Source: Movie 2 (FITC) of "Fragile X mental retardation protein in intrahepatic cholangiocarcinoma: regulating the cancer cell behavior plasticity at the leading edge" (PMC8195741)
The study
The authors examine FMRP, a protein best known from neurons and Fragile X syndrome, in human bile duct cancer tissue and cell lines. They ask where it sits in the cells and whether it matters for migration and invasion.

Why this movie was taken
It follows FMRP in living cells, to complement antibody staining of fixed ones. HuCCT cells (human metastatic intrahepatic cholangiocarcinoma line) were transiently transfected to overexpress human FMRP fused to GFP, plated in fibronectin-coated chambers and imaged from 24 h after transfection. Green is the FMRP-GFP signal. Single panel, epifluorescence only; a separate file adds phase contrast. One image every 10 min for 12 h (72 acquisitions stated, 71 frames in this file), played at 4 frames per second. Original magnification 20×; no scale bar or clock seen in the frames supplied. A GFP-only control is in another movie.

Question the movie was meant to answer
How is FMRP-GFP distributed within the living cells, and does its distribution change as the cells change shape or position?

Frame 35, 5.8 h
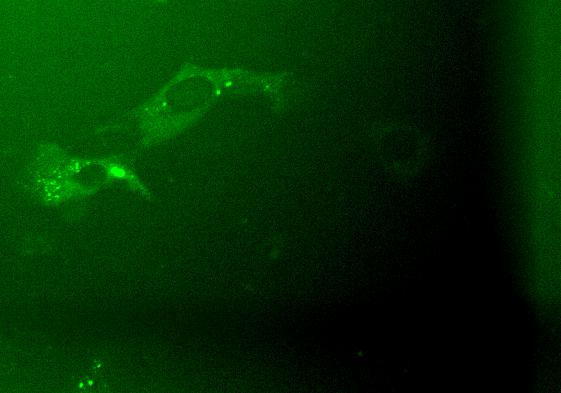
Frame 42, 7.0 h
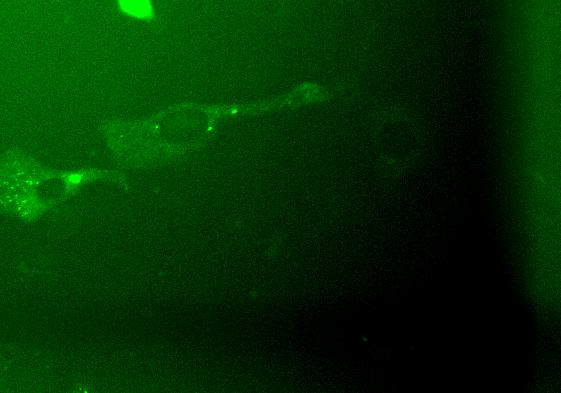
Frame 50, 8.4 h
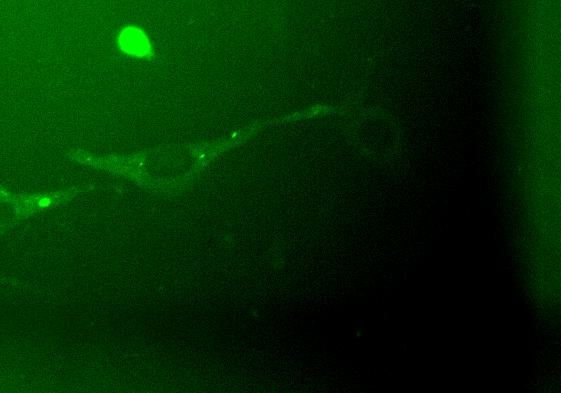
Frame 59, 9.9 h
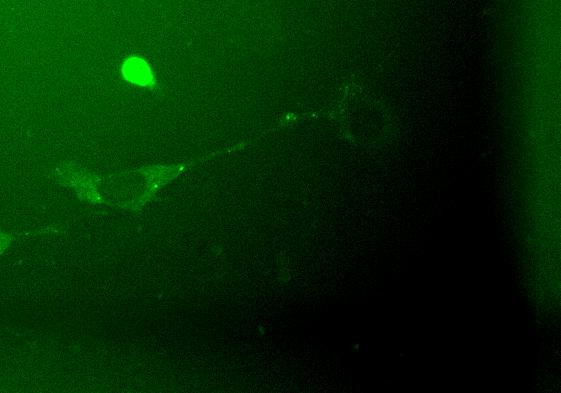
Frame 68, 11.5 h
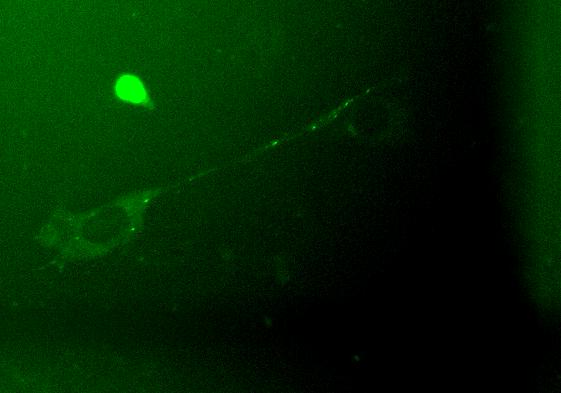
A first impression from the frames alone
The compact cell leaves FMRP-GFP specks on the substrate, and the elongated cell then moves over them and along the same path. Seen: when the compact cell's tail lets go (7.2-7.5 h), faint FMRP-GFP specks stay almost fixed for at least an hour while the cell crawls away. The elongated cell's body overlaps that place by about 9.3 h, and its front swings toward the compact cell's trailing strand by 10.3-10.6 h. Known: retraction fibres of migrating cells can leave membrane fragments and migrasomes, and migrasomes can carry RNA and be taken up by other cells. Inference: an mRNA-binding protein may be left in such remnants, so carcinoma cells could deposit RNP material and a path cue together. Simple cytoplasmic tearing is equally possible, and sheet drift explains much of the later turn.

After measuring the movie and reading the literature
FMRP specks ride on a crawling cell's tail
In one cell of one movie, glowing FMRP specks appear on the thinning tail of a cancer cell crawling through a crowded sheet and stay tethered to it for at least an hour and a half; that they are left behind, followed or taken up by the next cell is not shown.

What the claim needs comes first. Deposition needs a clean break, a path cue needs many followers with and without trails, transfer needs differently coloured cells, and an RNP claim needs RNA and membrane markers. None is available. A clean break is seen in 0 of 2 FMRP-GFP tails, and following rests on one event.

What is seen is simpler. As the compact cell crawls left, its tail tip thins into a bright speck at about 7.0-7.3 h, tracked in 11 of 11 frames at 4-8 local standard deviations. It is not let go then: a faint strand joins it to the tail, above all null paths in 11 of 11 frames to about 8.9 h. From frame 56 gaps appear, but the mean stays above null, so I withdraw my earlier statement that the strand reaches null. Phase contrast shows a bright fibre there.

Nor is this bare substrate. The cells form a confluent sheet and the speck moves with the cell beneath it, (-3,+21) against (-8,+22) px. Ambient spots, 6-39 per frame, are as bright, so only continuity identifies the speck as tail material.

The elongated cell does abut the remnant from about frame 56 and meets the strand end at frame 62. The evidence on following is mixed. The stated swing (frames 57-63) matches sheet motion. A leftward excess beyond the sheet begins at frames 45-51 and peaks at 51-57, and a downward excess appears at 63-69; these could suit a cue. But the leftward rise precedes contact, and a similar downward excess occurs at frames 33-45, before any specks. The strand-end patch persists to the end, but both cells are green, so transfer cannot be judged.

Movie 1 repeats the beaded, attached tail: strand above null in 6 of 6 frames. The GFP movie offers no comparable tail. Figure 3 shows FMRP beads on long strands and one apparently separate piece; Supplementary Figure 5 shows granular FMRP-GFP and diffuse GFP, without tails evident.

Best reading: ordinary tail thinning with FMRP-GFP cytoplasm or granules caught in beads (about 80%, inferred). Migrasomal mRNA transfer, follower trails and FMRP in vesicles are known. What remains new is a live view of FMRP-GFP beads on a rear tail in two cells; the joint deposit-and-cue claim is not supported.

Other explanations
Migrasomes carrying FMRP/RNP: about 10%. For: beads on a fibre, the usual site. Against: no growth or rounding resolved, no marker; release 0 of 2 tails.
Debris or granules in other cells: about 5% for A, likely for several other specks. Against for A: it forms from the tail tip.
Path cue: about 5%. Needs many followers, crossings with and without trails, and trail removal; none can be run on one event. For: leftward excess starts at frames 45-51, when the specks appear, peaks at 51-57 (nucleus -29 px, sheet interquartile -14 to -4), and a downward excess comes at 63-69. Against: the leftward rise starts before contact at about frame 56; a similar downward excess (+16, +9) occurs at frames 33-45, before any specks; the stated turn (57-63) matches the sheet.
Uptake or transfer: about 5%, needs differently coloured cells. Both cells are green, so the persistent patch may be the elongated cell's own protrusion.
Selective FMRP retention over plain cytoplasm: untestable here.

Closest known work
Nearest: PMC8026638 (opened): migrasomes carry mRNA and protein to recipient cells. Same: RNA-related cargo proposed in tail remnants. Differs: purified migrasomes with RNA and function tests; FMRP not mentioned in the passages read.
PMC9091308 (opened): breast cancer cells leave EV-rich, hyaluronan-coated trails that followers track; tracked cells with hyaluronan removal, against one event here.
PMC10746700 (opened): FMR1 protein loaded into extracellular vesicles in inflammation; a different route.
PMC5674152, PMC9950420, PMC12887596 (abstracts only): migrasomes form on retraction fibres; RNA-stained migrasomes in Dictyostelium.
PMC8195741 Figure 3 (opened): FMRP beads on long strands, fixed.
Left as new: only a live view of FMRP-GFP beads on a thinning rear tail, in 2 cells of 2 FMRP-GFP movies.

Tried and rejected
Bare-substrate deposition: rejected. Clean release at 7.2-7.5 h: rejected. My own earlier statement that the strand is at null by frame 56: withdrawn, the mean is still above null. Brightness as proof of FMRP-GFP: rejected. Path following: unsupported, not disproved. GFP control for selectivity: unusable. A check gave no output; replaced by checks.

